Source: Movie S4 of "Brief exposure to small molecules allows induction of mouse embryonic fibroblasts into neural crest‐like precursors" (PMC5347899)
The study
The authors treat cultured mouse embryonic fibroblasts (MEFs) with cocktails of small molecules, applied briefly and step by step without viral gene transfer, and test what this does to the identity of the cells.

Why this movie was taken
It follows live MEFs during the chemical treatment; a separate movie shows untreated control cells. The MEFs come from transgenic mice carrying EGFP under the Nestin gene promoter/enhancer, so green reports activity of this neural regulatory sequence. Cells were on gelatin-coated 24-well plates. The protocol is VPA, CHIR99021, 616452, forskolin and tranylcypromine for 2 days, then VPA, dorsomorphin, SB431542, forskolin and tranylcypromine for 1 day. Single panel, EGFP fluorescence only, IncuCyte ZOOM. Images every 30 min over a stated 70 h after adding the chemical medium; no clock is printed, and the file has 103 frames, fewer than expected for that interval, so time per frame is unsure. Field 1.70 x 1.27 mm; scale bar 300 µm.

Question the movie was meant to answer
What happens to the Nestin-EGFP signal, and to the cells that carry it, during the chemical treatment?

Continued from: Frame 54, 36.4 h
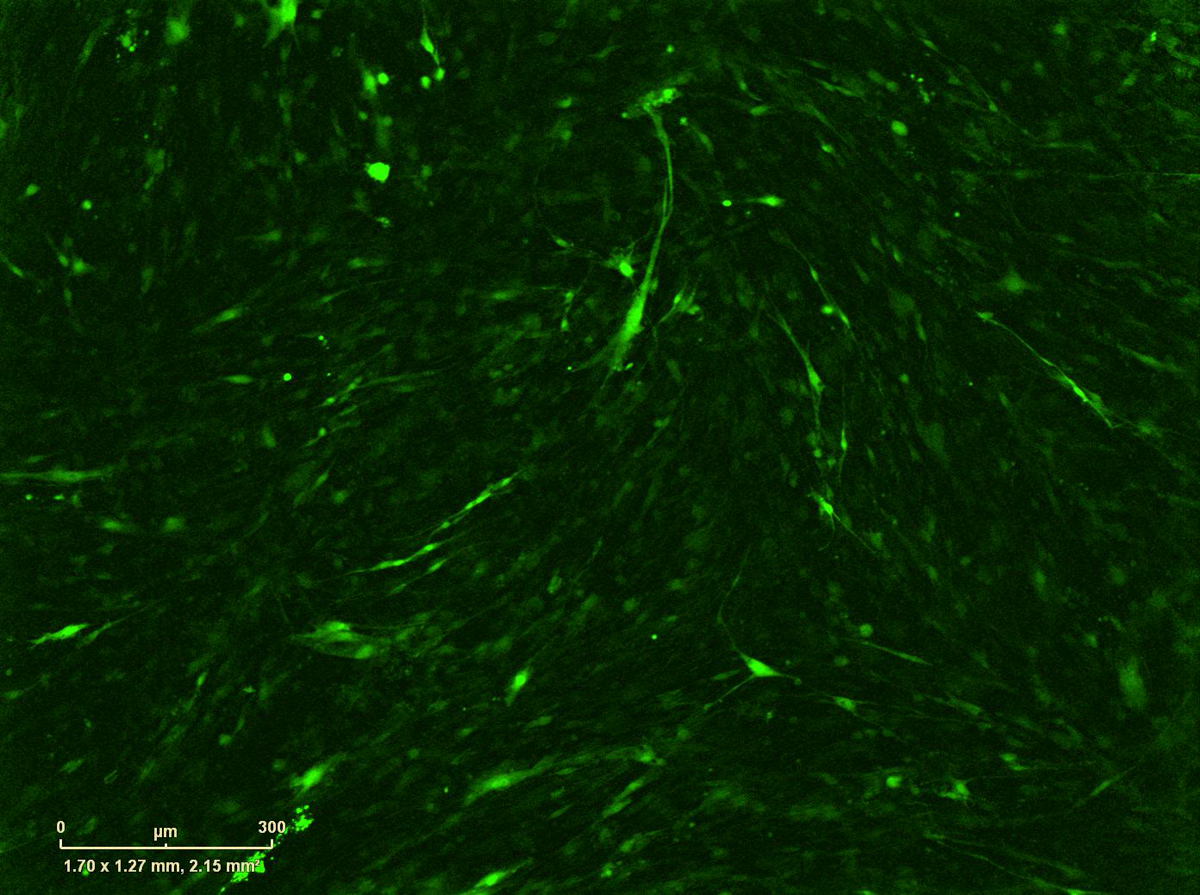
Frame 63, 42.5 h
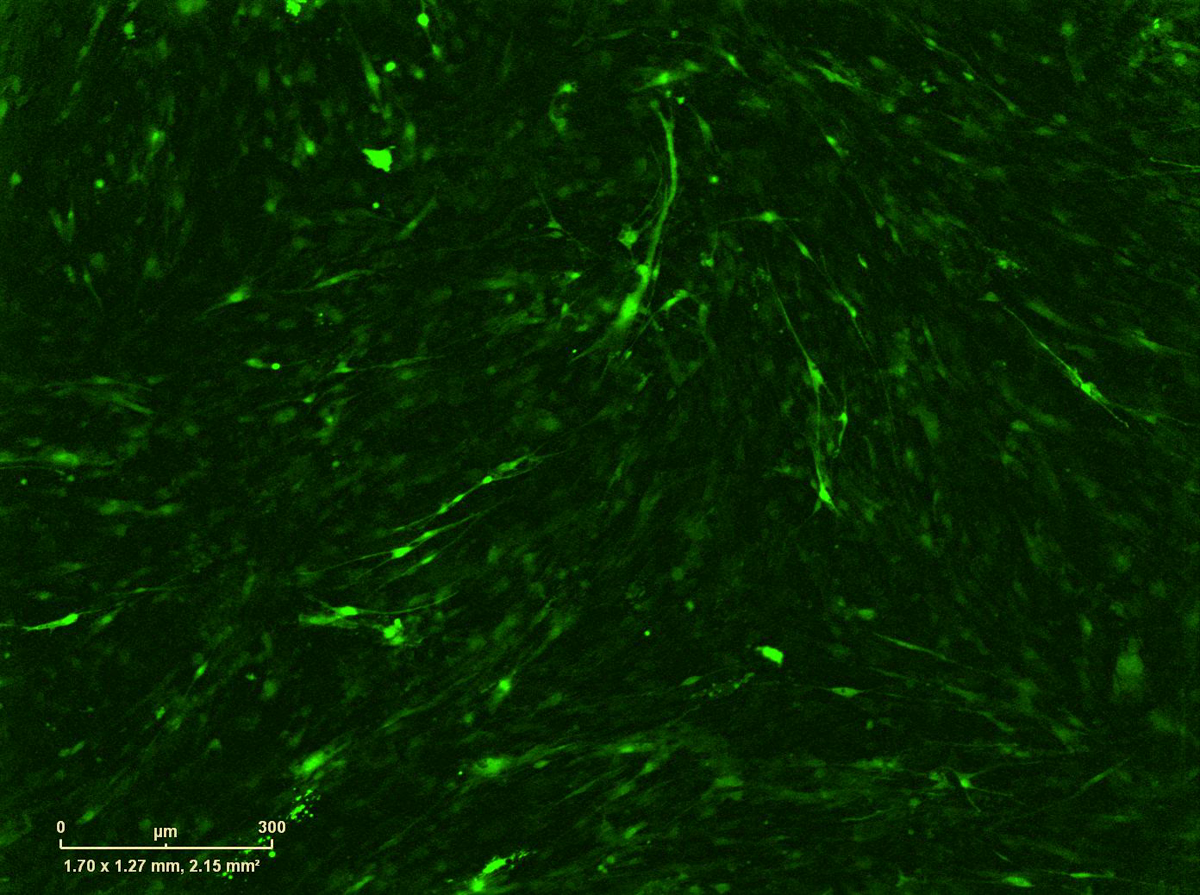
A second phase of Nestin-EGFP gain is under way while some carriers lose processes or integrity. Bright bodies climb from about 155 to 186 since 36.4 h, and summed signal rises by about a tenth, with little change in the count of an untreated field. Some cells in the upper left go from diffuse to bright where they lie, so migration does not account for it. Continued chromatin opening by VPA and tranylcypromine could drive this, but a general rise in transgene expression would look the same.

The triangular cell is a compact body without its long curved process by 39.8 h. A row of small beads later lies where its lower-left arm ran, so that arm probably fragmented rather than simply retracting. Cytoskeletal collapse or early death would explain this, and its neurite-like shape was not stable.

At lower left, what looked like one broad cell resolves into at least two: one narrows into a spindle, while its dim neighbour contracts into a bright, irregular clump between 41.2 and 42.5 h. That is too fast to need new EGFP synthesis; condensation, perhaps dying, is likelier. In the central stream, the bright bodies of the chain separate more clearly, with a parallel row beside it.

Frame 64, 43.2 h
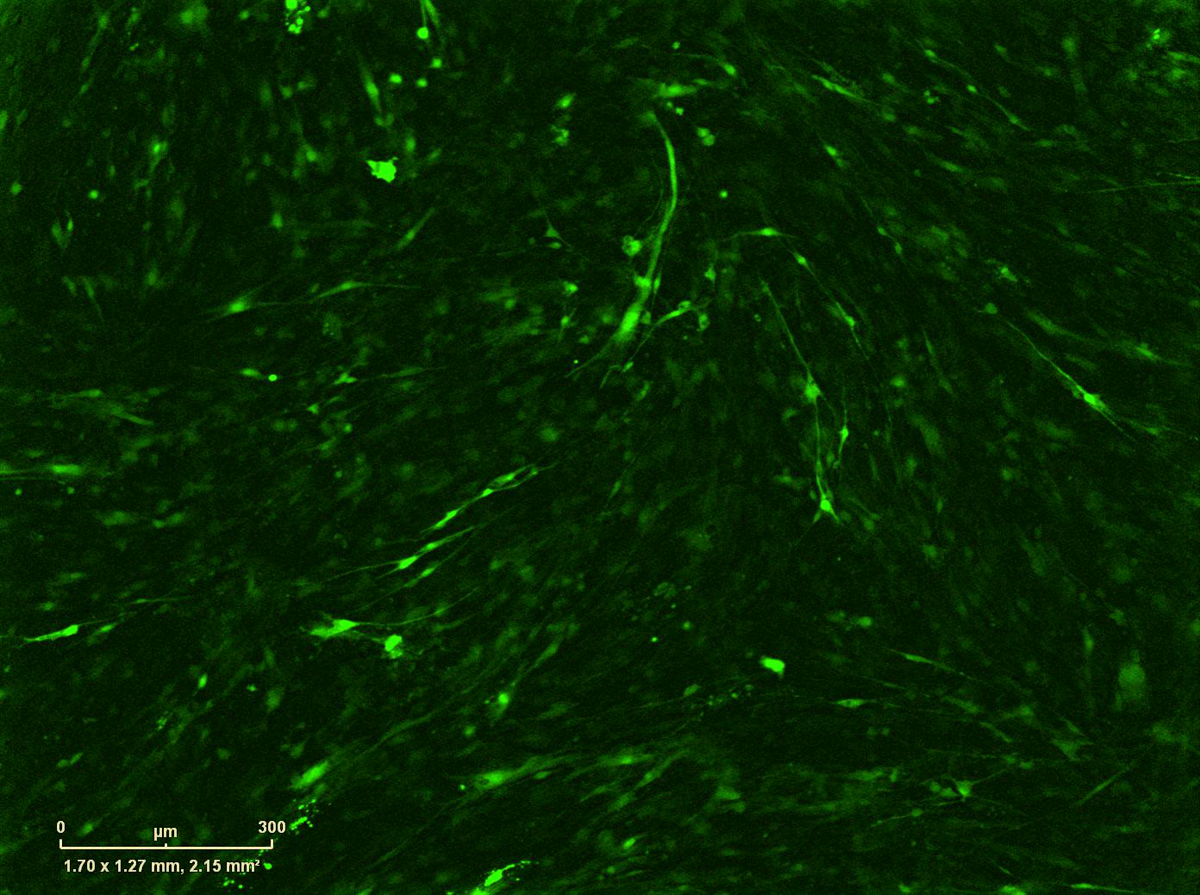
Over this single short interval the EGFP-bright cells mainly adjust shape, with no new reporter switch-on evident. The whole field shifts together by roughly 15 µm, so that displacement is not migration.

At lower left, the spindle's compact body widens into a wedge that now runs into the dim, broad area behind it, while its long thin process persists. The dim area may be part of this same cell, so my count of at least two separate cells there is less secure; overlap would look alike. The adjacent irregular clump consolidates into a denser mass with small fragments beside it, strengthening the case for dying.

In the central stream, a thin stretch between bright bodies thickens into a spindle, probably as cytoplasm or a cell body shifts along it, while the parallel row stays in place. Farther down, a small spindle loses its tails and a nearby cell becomes granular, probably early death. These changes within about 40 minutes fit redistribution of existing EGFP better than new synthesis.

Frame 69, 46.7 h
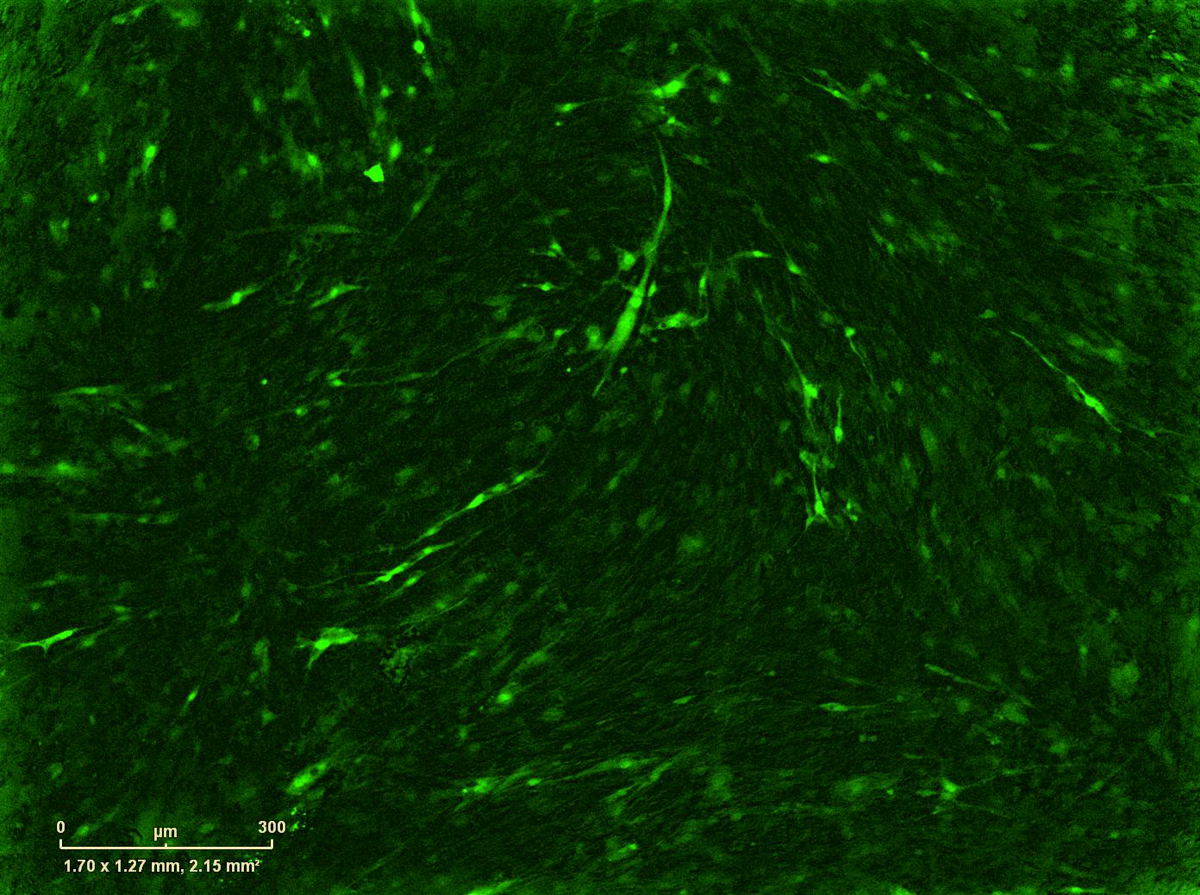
Most of the visible change falls in the last 40 minutes, when loosely attached cells and debris leave together while spread EGFP-bright cells stay. The compact cell below the field centre, which had been the triangular cell, is bright until 46.0 h and gone by 46.7 h, and debris at the upper and lower edges thins at the same step. The lower-left clump, already breaking into granules from 44.6 h, becomes a faint residue, which supports the earlier reading of dying. Such synchrony suggests washing at the planned 2-day medium swap, with time labels slightly early, rather than a burst of apoptosis; the swap itself is inferred, though the untreated field also brightens at this step.

The wedge-shaped cell beside that clump still has the far part of its long process at 46.7 h, but the stretch near its body is too faint to see, so the process has thinned or been partly masked rather than withdrawn. The central chain's cells and the broad spindle persist, so they are firmly adherent. Up to 46.0 h the number of bright bodies had edged up to about 197. The background then jumps, so brighter-looking cells at that step cannot be read as reporter induction or as a response to dorsomorphin and SB431542.

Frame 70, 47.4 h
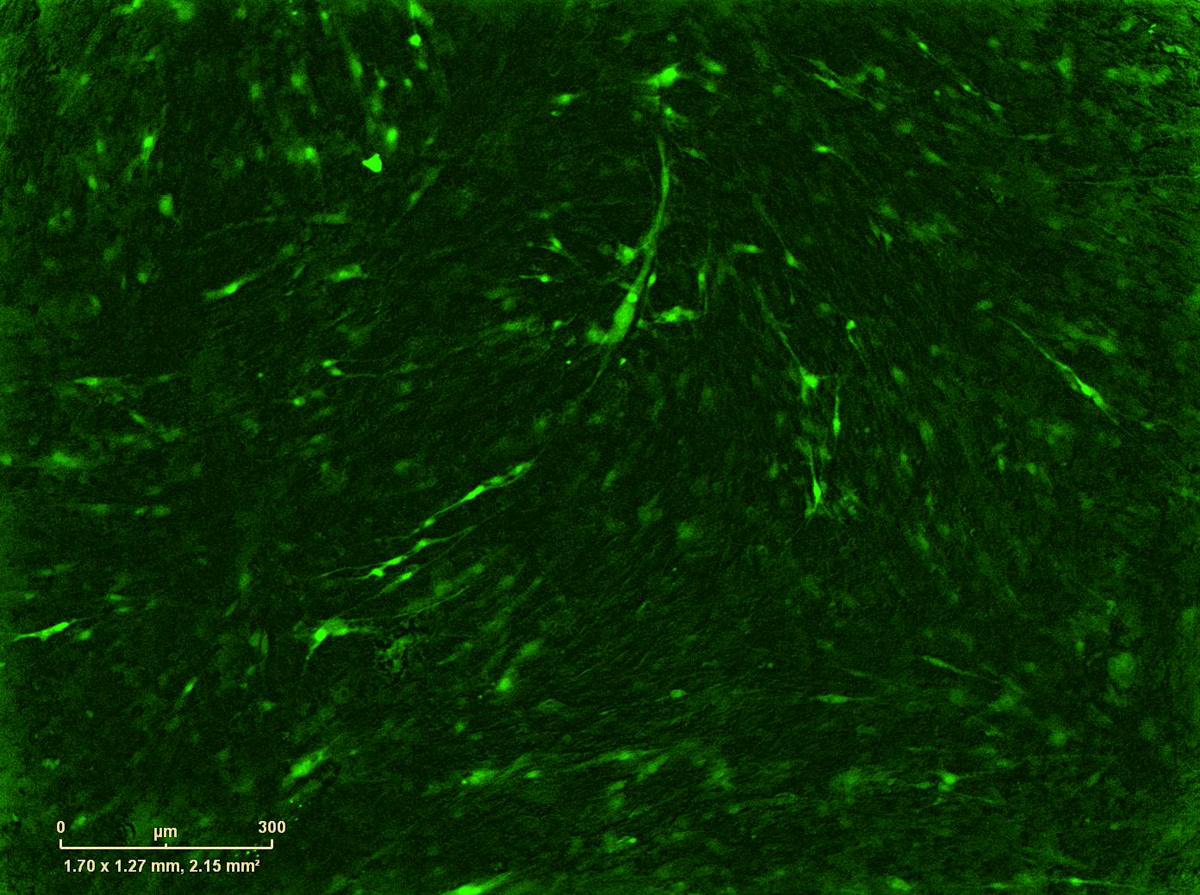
Just after the probable medium swap, the EGFP-bright cells stay attached and several shorten or lose fine processes, without a new reporter switch-on. The whole field shifts by about 15 µm, consistent with plate handling, so that displacement is not migration. Left of the broad central spindle, one cell exchanges its tapered ends for a blunt, compact body. Near the top, another loses the thin arm reaching toward its bright neighbour. A longer process farther down becomes faint and patchy, and the body at its end now resolves into two bright lumps; without visible rounding beforehand, division is unproven.

Contraction after shear or altered signalling could explain these changes, although slight defocus would also hide thin arms. The broad spindle instead keeps its shaft and tail, while its base gains a brighter side lobe, either its own protrusion or the flanking cell pressing against it. The central chain persists, supporting firm adhesion. It is too early to attribute any change in EGFP to dorsomorphin or SB431542.

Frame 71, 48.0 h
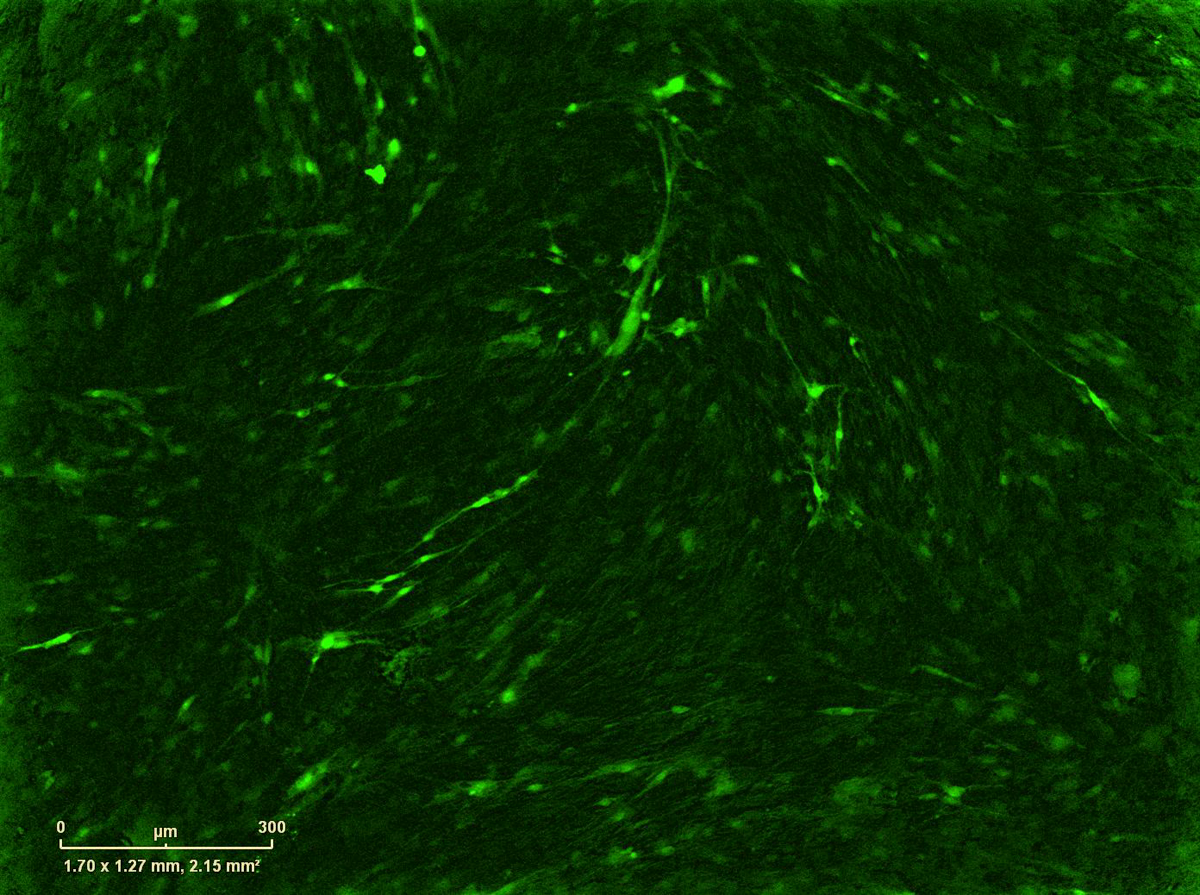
The EGFP-bright cells look polarised and well spread, so any contraction after the probable medium swap was brief. The cell left of the broad spindle, blunt at 47.4 h, again has tapered ends. Fine arms reappear below the bright cell near the top, and the patchy process farther down is continuous again beside its two bright lumps. Cells can regrow short tips in about 40 minutes, and overall fine contrast barely changes over this step, so recovery of the cells themselves is a reasonable reading, although local focus could still contribute.

The broad spindle's base loses its side lobe and tapers, so that lobe was transient or belonged to an overlapping cell. Just to its right, an elongated cell turns compact and spiky, while the lower-left wedge gathers its body and shows clearer thin arms, consistent with continuing cytoskeletal remodelling. The central chain stays in place apart from a field-wide shift. The number of bright bodies is steady, near 190, so there is no new step in Nestin-EGFP expression.

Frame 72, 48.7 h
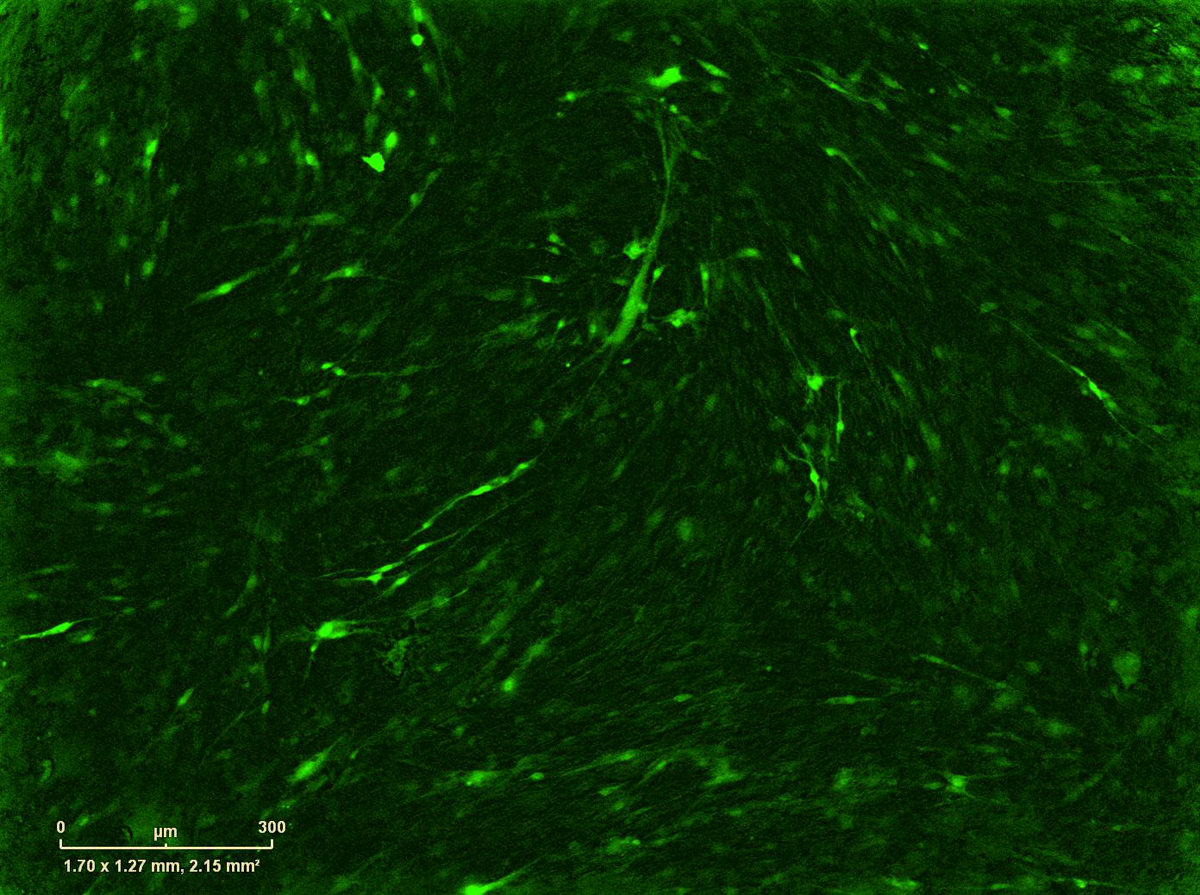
The EGFP-bright cells are in a quiet phase: about 2 h after the probable medium swap they remain attached and polarised, with no new reporter switch-on. The bright cell at the lower edge only enters view because the whole field shifts by about 15 µm; it is neither newly activated nor migrating.

The central chain keeps its position relative to its neighbours, while its upper swellings smooth into a more continuous spindle, probably as cytoplasm redistributes along it. The small round body beside the broad spindle's base now looks like a bump on its flank, so a neighbour is pressing against it or the spindle is making a short protrusion. The spiky cell to the right turns patchier, which could be flattening or early stress. The two bright lumps on the long process persist as a close pair, favouring two cells, though division was not seen. Promoter changes caused by dorsomorphin and SB431542 could still lie hidden behind EGFP's lag.

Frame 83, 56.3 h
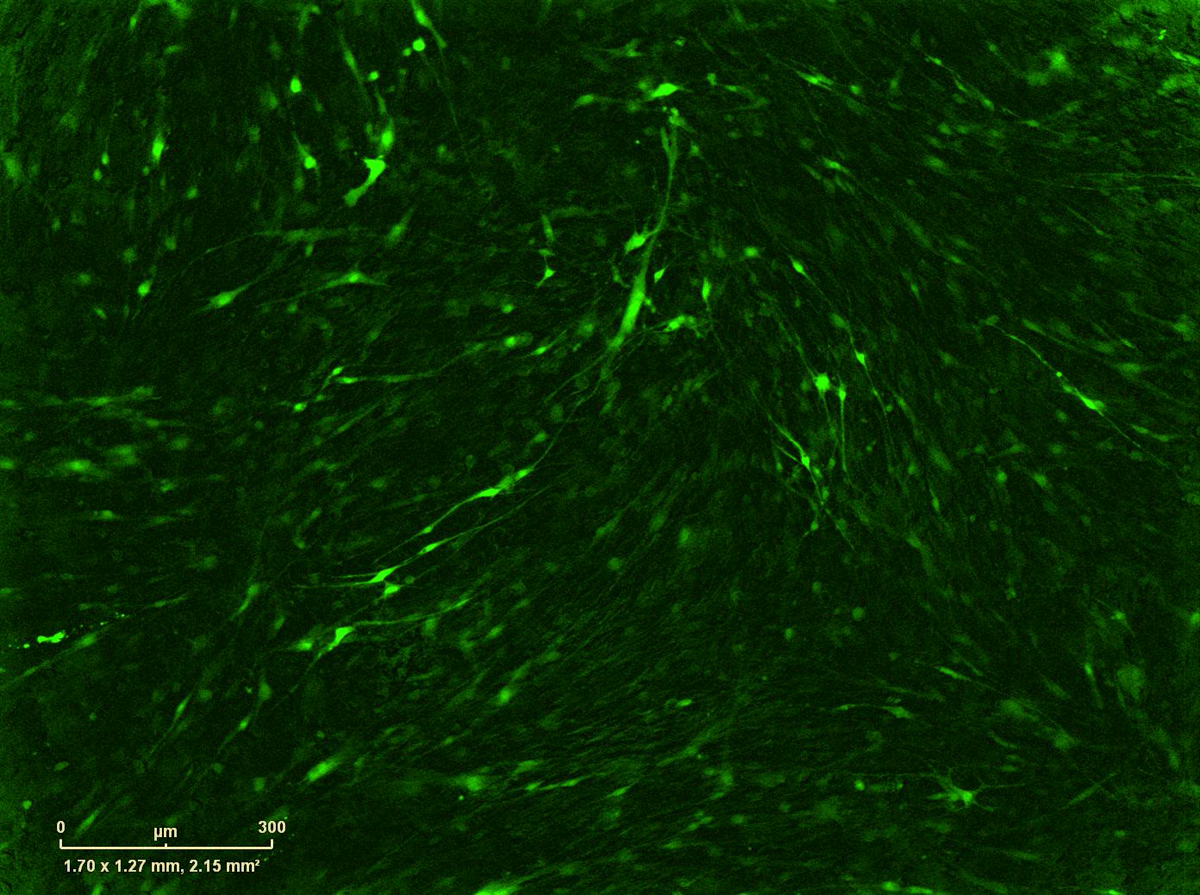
The gain in Nestin-EGFP reaches its peak here and levels off. Bright bodies climb from about 192 to 227 by 51–53 h, then ease to about 210 by 56.3 h, while an untreated field stays near 40–50. More moderately bright cells stand out across the streams, including small round ones at upper left. The rise followed the probable medium swap but continues one that began long before it, so it need not be a response to dorsomorphin or SB431542; the background falling after the swap and better contrast could add to the last step.

The EGFP-bright cells also carry longer, finer processes while staying largely in place. The wedge-shaped cell at lower left regains a continuous process of over 100 µm toward the field centre by about 52 h and keeps it to 56.3 h. A thin strand running from the central chain toward the broad spindle becomes clearer, and the lower-right cell becomes star-shaped. Sustained cAMP with TGF-β/BMP inhibition could favour such shapes, but ordinary respreading would too, and shape alone does not establish neural identity.

The left-edge spindle breaks into beads by 50.1 h and never recovers, most likely by apoptosis. Conversely, the compact bright cell at upper left spreads a broad arm by about 55 h, so it was viable.

